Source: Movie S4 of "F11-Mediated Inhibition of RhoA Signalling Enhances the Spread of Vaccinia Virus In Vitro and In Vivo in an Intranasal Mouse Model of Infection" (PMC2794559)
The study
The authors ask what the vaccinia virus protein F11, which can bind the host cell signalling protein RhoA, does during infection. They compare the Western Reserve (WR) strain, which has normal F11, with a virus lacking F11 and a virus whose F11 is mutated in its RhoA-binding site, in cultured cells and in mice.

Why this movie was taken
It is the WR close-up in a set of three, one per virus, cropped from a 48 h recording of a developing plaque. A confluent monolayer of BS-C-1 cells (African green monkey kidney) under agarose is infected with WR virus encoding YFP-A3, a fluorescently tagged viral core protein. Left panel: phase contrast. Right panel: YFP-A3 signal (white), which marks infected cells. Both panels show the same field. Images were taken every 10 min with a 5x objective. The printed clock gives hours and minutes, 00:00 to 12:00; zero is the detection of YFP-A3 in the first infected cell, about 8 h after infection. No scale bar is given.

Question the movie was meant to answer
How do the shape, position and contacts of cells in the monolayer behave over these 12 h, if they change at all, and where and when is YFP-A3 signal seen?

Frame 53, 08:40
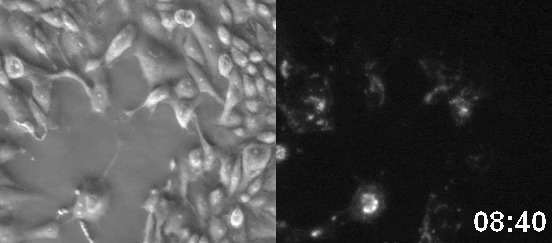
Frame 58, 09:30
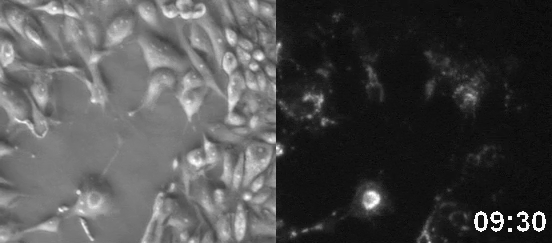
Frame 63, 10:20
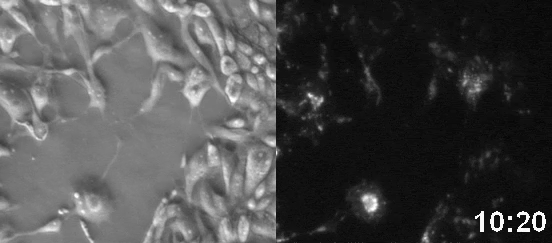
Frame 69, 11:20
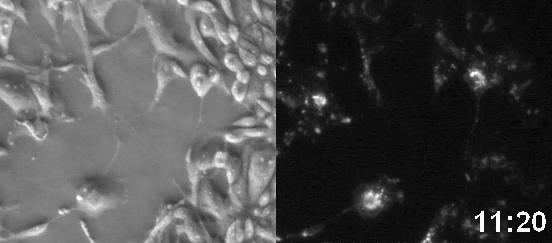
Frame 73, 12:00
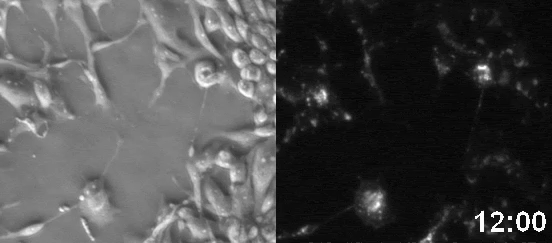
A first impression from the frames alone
A thin fibre thickens from the cell end and gains YFP-A3 after the main tether has let go. Seen: after the tether breaks near 09:10 only very fine fibres remain under the rim cell. From about 10:10 one fibre becomes visible progressively farther from the cell. It carries a bead and a kink around 11:10 to 11:30, is straighter by 12:00, and faint YFP-A3 lies along much of its length. A plain retraction fibre is usually expected to thin or break. Inference: cytoplasm, possibly with cores, may be squeezed into an existing fibre as the cell rounds, or the cell may be growing a new protrusion; the late straightening suggests rising tension. Transfer is not shown, and the cells below already had signal.

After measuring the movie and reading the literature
A retraction fibre fills with viral core protein
As one vaccinia-infected cell packs itself together and pulls back, a hair-thin thread it left behind, until then almost free of viral signal, fills with fluorescent viral core protein from the cell outwards in about half an hour and is broken about an hour later, with no evidence that virus crossed it.

Cells infected with wild-type vaccinia pull away from the centre of this plaque and leave thin threads over bare ground. Does one of them really gain viral core signal after the main bridge breaks? In one thread of five strands measured, yes. What caused it is untested, and one thread in one plaque cannot stand for a class.

The signal is weak until about 10:40, then rises base first: half-rise at frame 65.9 near the cell, 66.6 in the middle and 68.1 far out, an order that held in all 2,000 noise resamples. The far part gains about eightfold. Focus elsewhere is flat, and a thread of similar phase contrast on the brighter, first-infected cell stays empty from frame 50. Glare is therefore unlikely, though a local height change of this thread is not fully excluded.

'Thickens' is too strong. Width stays at the resolution limit; only contrast grows. The thread was faintly visible earlier and carried weak YFP, so it is enriched, not filled from zero. Two roots become one just before the gain, and this probably explains much of the phase change. It does not explain the YFP: the second root was almost empty.

The gain coincides with compaction of the cell: the area holding half its YFP falls from 241 to 170 px in frames 65-69, without a rise in total, while the first-infected cell does not compact and its thread stays empty. That comparison is one against one. My inference is that contraction pushed core-protein-containing cytoplasm into an existing retraction fibre; directed transport fits the order equally well. Against me, summed signal in a wide window near the tip shows no clear rise. The kink holds its place for about 40 min and then opens, as expected if an attachment or fork let go.

The thread is whole at 12:00 and broken by 12:40. Transfer is not shown: the cells below already had signal. The mutant movies have almost no open ground, so they neither repeat nor contradict it.

The paper prints the thread in Figure 4 without comment. Nanotubes drawn out between separating vaccinia-infected cells are published (PMC5357912), and a review cites poxviruses in retraction-fibre swellings (PMC11473597). What remains new is the timing, in a single fibre: a new case of a known kind. Fast membrane and core imaging with and without blocked contraction would settle it.

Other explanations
1. Merging of roots alone (12%). For: two roots become one just before the gain; middle phase contrast rises 1.8-fold. Against: YFP rises 6-8-fold, and the right root was nearly YFP-free (0.5-1.8). May explain most of the phase thickening.
2. Directed transport of cores along the fibre (12%). For: uneven peaks. Neither tested nor excluded at 10 min; the base-first order fits it too. Its timing with compaction would be coincidence.
3. New protrusion growing out (6%). Against: the line was there earlier, and the chord lengthens 47 to 59 px as the ends part.
4. Focus or light bleed (4%). Against: flat focus measures; empty fibre on a brighter cell. A local height change of this one fibre as its cell rounds is not fully excluded.
5. YFP from the lower cells (1%). Against: base-first from the upper cell.

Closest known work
Nearest opened: PMC5357912: vaccinia-infected Vero cells form membrane nanotubes, 63.7% drawn out as contacting cells move apart, lengthening with migration, actin-rich. Same: thin links lengthening between separating infected cells. Differs: the text read gives no viral core cargo and no late filling.
PMC11473597 (opened at passages): review; swellings arise at junctions or tips of retraction fibres, and it cites poxviruses inside migrasomes (Lv and Zhang 2023; Zhao et al. 2024; searched for, a check, not available, not opened). Same: poxvirus material in retraction-fibre swellings. Differs: no time course of a fibre filling in the passages read.
PMC10904554 (passages): nanotubes in virus spread; cites both F11 and the 2017 nanotube study.
PMC5425256 (passages): F11 drives cell contraction through RhoC and ROCK; no fibre filling in the passages.
PMC9769577 (abstract only): Chlamydia in nanotube-like links.
Left as new: only the timing, in one fibre, of late base-first loading during compaction.

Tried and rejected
Focus change. Bleed (control fibre); a first control path in a check ran through the cell halo and was dropped. Window-integrated YFP as a merging test: too noisy near the tip, does not support a rise there. Path tracing failed in frames 54, 56 and 73, not used. Diameter: resolution-limited. Lower-left strand tracing unsteady. Transfer: lower cells had YFP from about frame 50-52, before filling, so untestable. Particle tracking at 10 min not attempted. Pixel size is not given, so distances stay in pixels.

